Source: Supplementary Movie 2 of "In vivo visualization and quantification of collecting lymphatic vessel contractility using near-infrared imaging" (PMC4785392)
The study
The authors surgically expose the inner side of the flank skin of deeply anaesthetised mice and film the collecting lymphatic vessel running from the inguinal to the axillary lymph node, to develop ways of measuring its pumping in the living animal.

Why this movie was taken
It compares one vessel and its valve before and after 0.5 µL of a near-infrared tracer (P20D680, 10 µmol/L) is infused into the inguinal lymph node. Only the GFP signal is shown, in grey, not the tracer. The mouse is Prox1-GFP: GFP marks lymphatic endothelial cells and is brighter at valves. Single panel, two clips in sequence, labelled "Pre-infusion" and "Post-infusion", each 8 s long and played at 10x speed (about 80 s real time). The printed clock appears to restart for the second clip; the gap between clips is not stated. Scale bar 500 µm. A second, thinner bright strand is not identified.

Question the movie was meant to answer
How do the vessel wall and the valve behave before and after the infusion?

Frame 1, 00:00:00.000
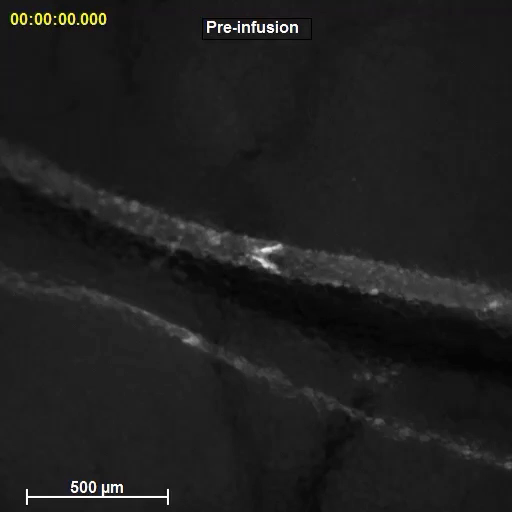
A collecting lymphatic vessel drains the inguinal node toward the axillary node, working as a chain of small pumps. Prox1-GFP shows its endothelial lining. The muscle cells around that lining, which do the squeezing, are unlabelled, so contraction has to be read from movement of the endothelial wall. In collecting lymphatics generally, pacemaker depolarisation brings calcium into the muscle, the segment narrows, and pressure opens the downstream valve while the upstream one closes against backflow. Stretch and flow tune this rhythm, so infusing even 0.5 µL into the node could change it by raising filling pressure.

Before infusion, the vessel is patent and roughly 120 µm wide, with its endothelium forming a continuous, mottled tube. A Prox1-high valve stands out as a V, whose arms meet the walls on one side and converge on the other. If these are leaflets seen edge-on, lymph normally flows toward the converging end. A slight gap there suggests they are not fully sealed, though one projected view cannot settle this, nor whether the wall is filling or contracting.

The thinner GFP-positive strand, with its own bright spot, is probably a smaller lymphatic. The dark band alongside the collector may be a blood vessel, but carries no label to prove it.

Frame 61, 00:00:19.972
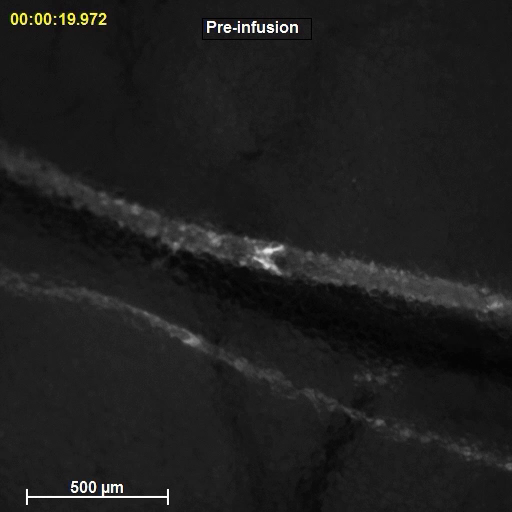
The collecting vessel is already pumping before any infusion. Its endothelial tube, full at the start, narrows by about 15% to its tightest near 5 s, is full again near 8 s, tightest near 12 s, full near 15.5 s and narrow once more now. Each stroke takes roughly 4 s to shorten and about as long to refill. Both walls move toward the lumen on both sides of the valve, so this is the unlabelled muscle squeezing the tube rather than the tissue shifting. At about 8 strokes a minute, the muscle has a working pacemaker despite deep anaesthesia. In a round tube a 15% narrowing would displace roughly 30% of the segment's volume.

The Prox1-high valve keeps its V through all three strokes. The leaflets crowd slightly together and slide a little along the vessel as the tube narrows, then return as it fills, so the wall probably carries them. They never meet, which suggests that these strokes build too little back-pressure to shut the valve. Lymphatic valves are known to be biased open, and a contracting downstream segment can then push some lymph backward through them (PMC6650476).

The thinner strand does not beat.

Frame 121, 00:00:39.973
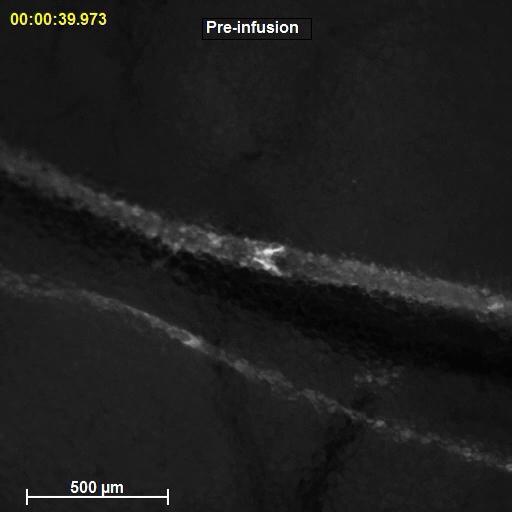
The collector's muscle keeps beating through a further 20 s. The tube is full near 23, 30 and 37 s and narrowest near 26.5, 33.5 and now at 40 s, so strokes come about every 7 s and each narrows the wall by about 15–17%. The slightly shorter interval and slightly deeper narrowing than in the first strokes suggest a pacemaker drifting a little faster rather than tiring.

The wall on the converging side of the valve starts each squeeze first, with the arm side following by about half a second. If the converging end points downstream, as valve anatomy predicts, the contraction runs upstream against the expected flow. In isolated rat collectors, contraction waves are normally biased toward this retrograde direction when inflow and outflow pressures are equal (PMC12148206), so it need not mean that lymph flows backward. The delay is close to the sampling limit, but it has the same sign in every stroke so far.

The valve leaflets still keep their V in every phase, shifting slightly with the wall, so the valve is not being shut by the beat.

In the thinner strand, the bright spot borders a small dark oval, consistent with a valve. That strengthens the guess that the strand is a small lymphatic, though it does not visibly pump.

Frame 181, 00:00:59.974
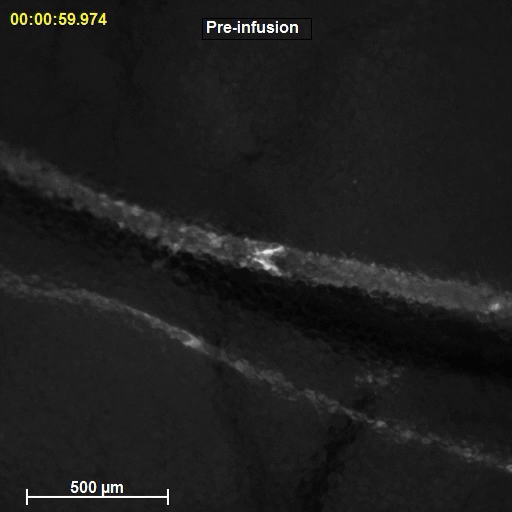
The collecting vessel continues to pump, with full phases near 44, 51 and 58 s, narrowings near 47.5 and 54.5 s, and a third squeeze under way now. The wall narrows by about 16–18%, a little more than in the first strokes, still about every 7 s. A steady full diameter with slightly tighter narrow phases means that the muscle is shortening more strongly rather than the vessel losing its filling. The converging side continues to contract first, by up to about 1 s, so the two sides of the valve are coordinated but not simultaneous.

The Prox1-high leaflets remain a V, drawn slightly together in each narrow phase and released in each full one. They do not meet, so the valve offers no visible barrier to backflow, and how much of each stroke moves forward remains unknown.

Rounded profiles roughly 40–50 µm across crowd the collector's border and the dark band, and are probably adipocytes, which commonly surround skin collectors. Fat lying over the tube could contribute to its mottled appearance, so the patchiness need not all reflect differences in Prox1 expression. The thinner strand remains still.

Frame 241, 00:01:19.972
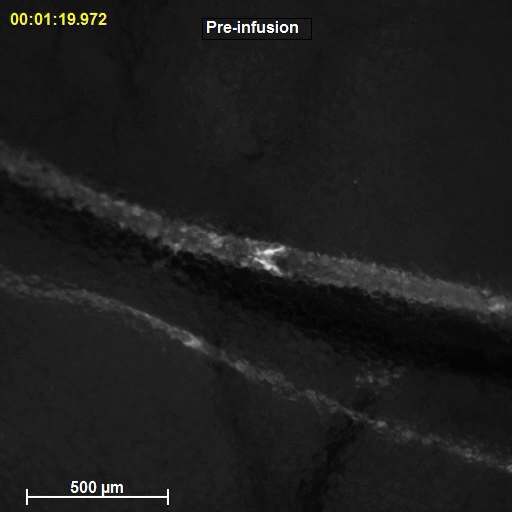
The collector ends its baseline still beating, with full phases near 65, 71 and 78 s, narrowings near 62, 67.5 and 74.5 s, and another squeeze starting now. Strokes here are only 6–7 s apart, a shade quicker than at the start. Over the 80 s, eleven contractions give about 8.5 a minute, each narrowing the tube by about a sixth. The muscle is therefore neither suppressed nor under-filled to the point of silence. The converging side now leads the arm side by about 1 s, and the part of the vessel farthest on the arm side moves least and barely follows one beat near 65 s. Coupling along the vessel is probably incomplete, with the pacemaker on the converging side.

The Prox1-high leaflets have followed the wall slightly with each beat without ever meeting. Small strokes at low pressure probably drive lymph to and fro past a valve that stays open.

Added fluid could strengthen the stroke, since amplitude in rodent collectors rises with pressure over the lowest range, and quicken it, since frequency rises with pressure too, whereas imposed flow lowers both (PMC12148206). The thinner strand and its probable valve are still.

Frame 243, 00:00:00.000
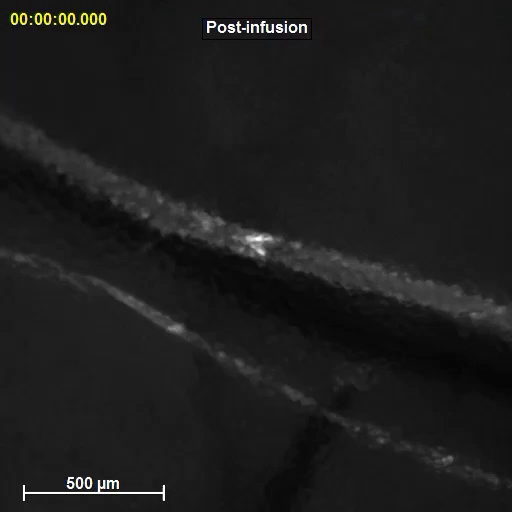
After infusion, the collector is caught in a filled phase, and its calibre is not larger than before. Its endothelial tube matches the baseline's full width on the side where the leaflets converge and is about a tenth narrower on the arm side. Any rise in lymph pressure has therefore not visibly stretched the wall. A stiffer, more toned wall could hide a pressure rise, and the vessel may also have rolled during the unstated gap, so widths between the two clips compare only roughly.

The Prox1-high valve has changed more clearly: its V is shorter and narrower, with the leaflets lying closer together. They may be nearer to closing, as back-pressure from the converging side would cause, or the vessel may have rolled and shows them at another angle.

The thinner strand has also changed, with a smooth, straight segment leading to its bright spot and tapering sharply at its far end. That segment could be filled between constrictions or contracted, or could simply be twisted. One moment cannot show how the pump is working; repeated movement of wall and leaflets would.

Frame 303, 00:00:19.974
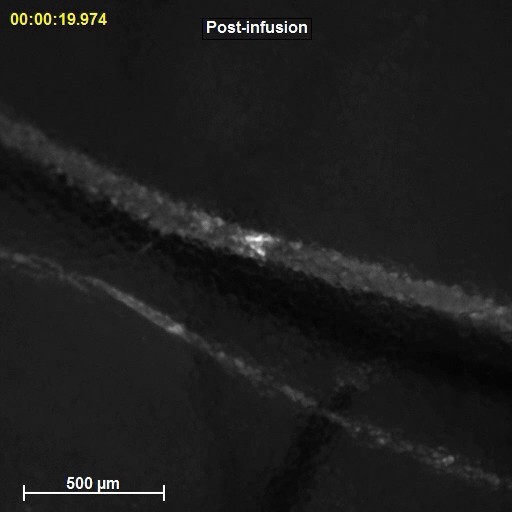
The collector now beats with a deeper, slower stroke. Its wall starts full, is tightest near 3.5 s, is full near 9 s, tightest again near 13 s and full by 20 s. It narrows by about a quarter on the converging side and nearly a third on the arm side, against about 15% before infusion. Strokes about 10 s apart make roughly six a minute instead of eight. The squeeze is still quick, most of it within about 3 s, but refilling now takes about 6 s. A longer filling time could itself allow a larger stroke. The two sides of the valve narrow almost together.

The valve has begun to work. Its Prox1-high leaflets stay apart during the first stroke. In the second they snap within about half a second into one compact bright patch at 11 s, hold it until 13 s while the wall is squeezing, then separate as the tube reaches its narrowest. In a neighbouring vessel filmed at higher magnification in the same study, leaflets that meet during the beat look the same. This is therefore most likely closure, caused by pressure on the downstream side exceeding that upstream, though a tight seal is not shown.

The thinner strand shows no clear pumping.

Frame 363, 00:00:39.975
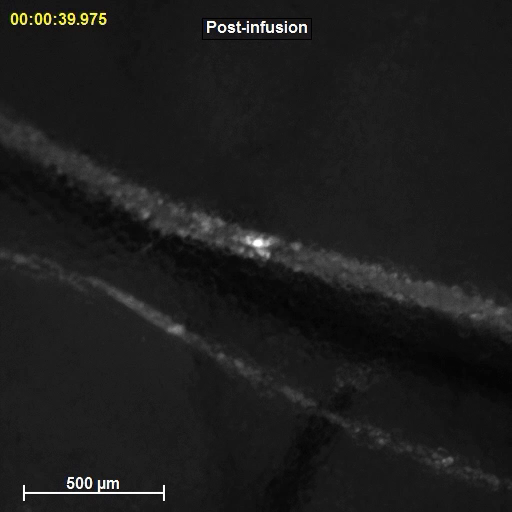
The collector's muscle keeps its slow, strong rhythm: the tube is tightest near 24 and 33.5 s, full near 29 and 39 s, and just starting another squeeze at 40 s. Strokes remain close to 10 s apart, as expected of one dominant pacemaker, and each narrows the wall by about a quarter to a third. The two sides of the valve contract within about half a second of each other, and the converging side no longer leads as it did before infusion. Refilling starts on the far arm side and reaches the far converging side 2 s or so later, which fits lymph entering from upstream.

The Prox1-high leaflets now meet once in every stroke. They gather into the compact patch from about 21 to 22.5 s, from 31 to 32.5 s and again now at 40 s, each time as the squeeze begins, and part before the tube is tightest. Closing at the start of contraction is what a valve should do when the segment beyond it pressurises and would otherwise push lymph back. Opening again as the squeeze ends would let the next filling pass.

The thinner strand shows no clear beat.

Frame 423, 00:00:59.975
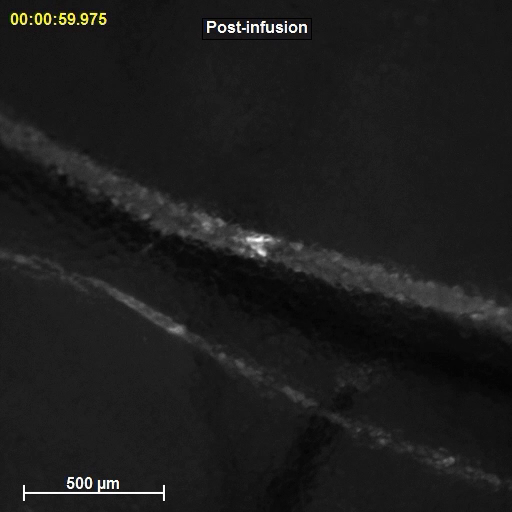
The collector's muscle has kept the same rhythm for a minute, with strokes tightest near 43.5 and 53.5 s bringing the count to six, and no extra beats between them. The GFP-positive wall narrows by about a fifth to a quarter on the converging side and about 30% on the arm side, and is full again near 49.5 and 59.5 s. In a round tube that would displace about 40–50% of the segment's volume per stroke, though some could return before the valve shuts. The strokes weaken only slightly on the converging side, so filling and pacemaker drive are being sustained.

The Prox1-high leaflets meet again in both strokes, from 40 to 42 s and from just after 50 s to about 52.5 s, and are apart at 60 s with the tube full and the next squeeze not yet begun. Each closure holds for about 2 s and remains plain when the thinner strand beside it is sharp, so breathing or loss of focus does not explain it. The leaflets part as the wall nears its tightest, presumably when the pressure holding them together has dropped. Whether they seal completely cannot be judged at this scale.

The thinner strand still does not pump.

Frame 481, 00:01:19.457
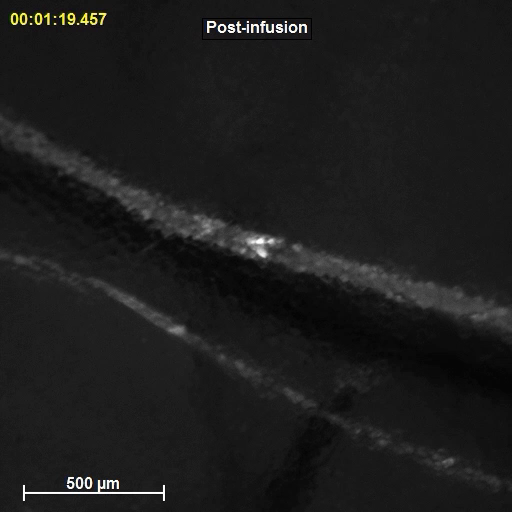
The collector is still pumping strongly, with a slight change at the end. Its wall is tightest near 64 s, full near 69 s, narrows somewhat less deeply near 73 s, is full by about 77 s and has begun a ninth squeeze now. That last stroke follows after about 8 s instead of 10, so the pacemaker sped up a little as its stroke became shallower.

The Prox1-high leaflets meet from just after 60 s to about 62.5 s, as in the five previous strokes, but stay apart through the shallower stroke near 73 s. A weaker contraction probably built too little back-pressure to shut the valve, as in the baseline. The first stroke of this clip also failed to close it despite being deep, however, so stroke size is not the only factor; the pressure difference across the valve must matter too.

Overall, the infused vessel moved from small, frequent strokes with an open valve to larger, slower strokes with a valve that closes. Higher filling pressure probably strengthened the stroke. Pressure alone usually quickens the rhythm, whereas imposed flow slows it (PMC12148206), so added flow may also be acting; tracer effects or anaesthesia cannot be excluded. The thinner strand never clearly pumped.

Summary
A collecting lymphatic works as a chain of pumps: muscle squeezes each endothelial segment, and valves limit backflow. Prox1-GFP marks the endothelium, so here muscle activity is inferred from wall movement.

Before infusion (0–80 s), the collector was already beating. The wall narrowed by about a sixth every 7 s, eleven times in 80 s (about 8.5 a minute), with narrow phases near 5, 12, 19.5, 26.5, 33.5, 40, 47.5, 54.5, 62, 67.5 and 74.5 s. The Prox1-high leaflets shifted slightly with each beat but never met.

After infusion, the stroke was deeper and slower. The wall narrowed by roughly a quarter on the converging side of the valve and nearly a third on the arm side, about every 10 s (about six a minute), with narrow phases near 3.5, 13, 24, 33.5, 43.5, 53.5, 64 and 73 s and a ninth squeeze starting at the end. In six of these strokes, the second to the seventh, the leaflets met for about 2 s as the wall squeezed. Full width did not clearly increase.

Extra filling pressure probably strengthened the stroke and back-pressure then shut the valve. Tracer effects, lighter anaesthesia or spontaneous change during the unstated gap remain possible. The thinner strand never clearly pumped.

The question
The movie answers this well for the wall: it contracts rhythmically in both clips, weakly and faster before infusion (full near 15.5 s, narrow near 19.5 s) and more deeply and slowly afterwards (full near 9 s, narrow near 13 s).

For the valve, the leaflets stayed in a V throughout the baseline and closed in most strokes afterwards (compact patch at 11–13, 21–22.5, 31–32.5, 40–42, 50.5–52.5 and 60.5–62.5 s). The patch is sharp and repeats at the same phase of the beat, so it is not a focus effect. Neither a tight seal nor one-way flow is shown, because no moving lymph is visible. One vessel, without a control infusion, cannot establish that the infusion caused the change.

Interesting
1. The stroke grew while the rate fell. Treating the vessel as a round tube, each stroke displaced about 30% of the segment's volume before and about 45–50% after, so the volume squeezed per minute changed little; the gain may lie in how much of it moves forward. Pressure usually raises frequency and imposed flow lowers it (PMC12148206), so flow may be acting as well as pressure. Confidence is high for the change, low for its cause. Graded saline infusions with pressure and flow recording, with and without nitric oxide blockade, would test it.

2. The valve closed only after infusion, and only in six of eight completed strokes. Lymphatic valves are biased open and can leak backward when the segment beyond them contracts (PMC6650476), so closure probably needs a threshold back-pressure. Confidence is high for the event, moderate for the explanation. Pressure on each side of the valve, with particle tracking of lymph, would show the threshold and any leak.

3. Before infusion, the wall on the converging side contracted first in all eleven strokes, by about half a second and by 1 s late in the clip; afterwards, the two sides contracted almost together with no consistent leader. The pacemaker may have moved, since raised inflow pressure favours forward conduction in isolated vessels (PMC12148206). Confidence is moderate, because images come only every half second. Fast imaging of a muscle calcium reporter would locate the pacemaker.

